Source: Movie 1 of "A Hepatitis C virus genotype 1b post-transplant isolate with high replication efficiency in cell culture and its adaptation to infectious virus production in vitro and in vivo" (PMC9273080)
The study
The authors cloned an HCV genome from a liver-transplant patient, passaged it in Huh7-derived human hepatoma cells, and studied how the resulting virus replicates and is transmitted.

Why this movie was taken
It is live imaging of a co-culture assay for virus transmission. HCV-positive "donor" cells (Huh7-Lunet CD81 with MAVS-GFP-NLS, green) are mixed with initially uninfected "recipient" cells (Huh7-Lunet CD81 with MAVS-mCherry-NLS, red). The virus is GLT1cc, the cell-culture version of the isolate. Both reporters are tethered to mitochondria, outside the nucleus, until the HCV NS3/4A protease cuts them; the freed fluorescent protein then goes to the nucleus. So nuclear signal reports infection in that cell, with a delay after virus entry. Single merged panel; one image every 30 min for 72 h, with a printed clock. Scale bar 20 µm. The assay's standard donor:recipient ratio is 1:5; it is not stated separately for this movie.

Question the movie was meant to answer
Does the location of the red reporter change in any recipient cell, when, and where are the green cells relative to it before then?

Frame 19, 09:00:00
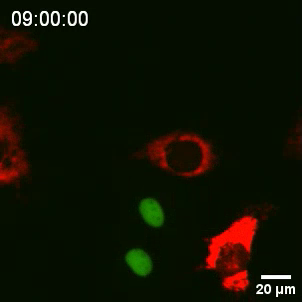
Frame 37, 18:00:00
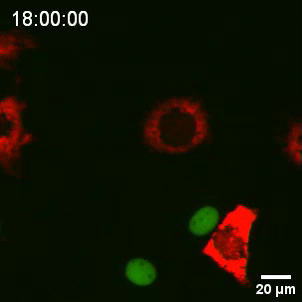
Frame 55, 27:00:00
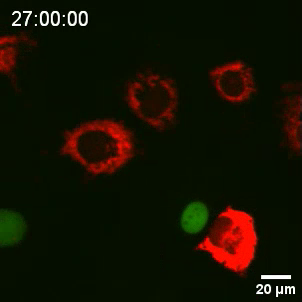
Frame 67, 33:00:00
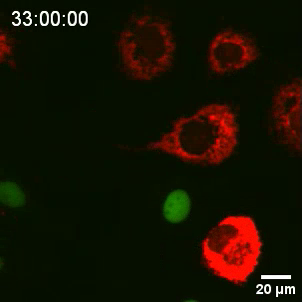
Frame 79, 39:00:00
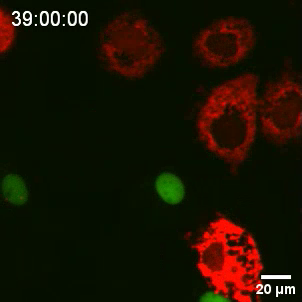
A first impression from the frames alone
Both converting recipients come from one ancestor but release reporter about 30 h and a generation apart. Seen: only two recipients convincingly release reporter. Both descend from the recipient that came within about 4 µm of a dividing donor at 05:00. One daughter converts from about 35:00. Its sister divides dark at 56:00, and one of the sister's daughters then converts from about 66:00. Inference: this may be onward spread from the infected siblings. It may instead be one early exposure in which few genomes were unequally partitioned, or stayed quiescent, through one or two mitoses before NS3/4A accumulated. The second reading would make late conversion beside an infected cell look like local transmission.

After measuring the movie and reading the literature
Sister cells reveal hepatitis C infection hours apart
In one family of red cells next to an infected green cell, one daughter showed hepatitis C infection at about 36 hours and a granddaughter on the other branch began to show it at about 67 hours, but the movie cannot tell whether the late one inherited virus or caught it later.

The cause was not tested: no entry block, viral RNA stain or matched unrelated cells exist for this movie, and the finding rests on 1 family in 1 movie.

When a cell catches hepatitis C virus, this reporter announces it only after the viral protease has built up, and hepatoma cells keep dividing meanwhile. The first reader noticed that both red cells that light up share an ancestor.

The family tree holds. The ancestor, beside a green donor from the first frame, divides at 19:00-19:30. Daughter A moves its reporter to the nucleus from about 36 h, nuclear red rising from 33 to 196, while sister B stays at 32-43. B divides dark at 56:00. One of its daughters, B1, departs from its sister from 66-68 h and reaches 2.6 times her nuclear signal at 72 h. I think B1 is converting, but its nucleus is barely brighter than its cytoplasm and cells are piled up.

One premise fails: the approach at 05:00 is 4.7 um only because the dividing donor's GFP fills its cell. The pair may have touched from the start.

The timing disfavours one early exposure. It needs a lag above 60 h against the authors' 16-48 h, and HCV RNA normally rises at 9-12 h with secretion from about 18 h, so virus caught at 0-6 h should have multiplied before the first mitosis. Onward spread from A's daughters fits B1's place, 24-28 um from one of them. Against that, they are close only 6-12 h before B1 rises, and 86-116 um from green is ordinary for a related GLT1 virus (median 97 um), so free virus remains a serious rival. A 16 h minimum lag would put B1's infection before B's mitosis; B2 is watched too briefly to decide.

The JC1 movies disagree. In S5 one sister converts at 28-36 h while the other stays dark to about 60 h. In S4 both daughters of a 31-32 h division brighten, hours apart. So 1 of 2 measured JC1 pairs is discordant, and none shows a late conversion on a dark branch. Relatedness neither guarantees nor rules out joint conversion.

The paper prints this field in S7A without marking B1, and admits the undefined lag and motility. The nearest opened paper models HCV spread with division and per-daughter infection states, but films no lineages. What remains is a descriptive caution. Entry blockade after 24 h with lineage tracking would decide.

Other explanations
(1) Late cell-free or donor-derived infection of B or B1, relatedness incidental: about 30%. FOR: for the related GLT1-20M the median distance from a donor to the nearest infected recipient is 97 um (38 um for JC1; S6B-C), so 86-116 um from green is ordinary; neutralising antibody AP33 cuts GLT1-20M spread (Fig 4E); relatives share a neighbourhood. AGAINST: B2, nearer green, is dark; that is one cell.
(2) One early exposure at 0-6 h, genomes unequally shared or dormant through two mitoses: about 8%. FOR: common ancestor; discordant sisters in S5. AGAINST: lag over 60 h; HCV RNA already rises at 9-12 h, so genomes should have multiplied before the 19:00 mitosis; S4 sisters both convert; A may itself have been infected after that mitosis (16-48 h lag allows entry to about 20 h).
(3) B infected at about 40-52 h and unequally inherited by B1/B2 at 56:00: sub-case of the best explanation and of rival 1, not excluded. B2 is seen only 4-6 h past B1's onset, so it may simply be later.
(4) B1 signal is overlap or piling: about 12%. FOR: nucleus/cytoplasm barely above 1, cells stacked. AGAINST: B1 exceeds B2 2.6-fold, nuclear edge and nucleolus visible, smooth rise over 5 h.

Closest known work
Nearest opened: PMC13252043 (preprint passages): agent-based HCV cell-to-cell spread model in which cells divide and each daughter's infection state is evaluated. Same: division and spread treated together. Differs: fixed-time foci fitted by a model, no filmed lineages. PMC8310333 (passages): HCV RNA rises at 9-12 h, secretion from about 18 h, spread model with proliferation of uninfected cells; gives times, no sisters. PMC9273080 (opened): the source, same movie and lag caveat. Title/abstract only: PMC11209313, PMC13046733 (hepatitis delta-like agents spread by cell division), PMC7392214 (HCV genomes stay or leave). What is left as new: one filmed GLT1cc family with staggered conversion across a division, plus one JC1 discordant pair; descriptive. Six searches, so absence is weak.

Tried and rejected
Rejected 05:00 as a distinct contact. Withdrew my first reading of S4 as simply discordant: closer frames show both daughters of the 31-32 h division brightening. A second S5 pair (mother dividing at about 5-6 h) was not counted because its non-converting daughter was not followed reliably past about 31 h. Automated ancestor masks merged with or lost the cell to the saturated neighbour in several frames (4-13, 16, 19, 28, 37-38), so those distances are approximate. Sibling segmentation misses the upper sibling at some times. Ring and cytoplasm ratios are contaminated by neighbours, so B1 is judged mainly against B2. No repeated frames. A's rise is the positive case for the nuclear measure.

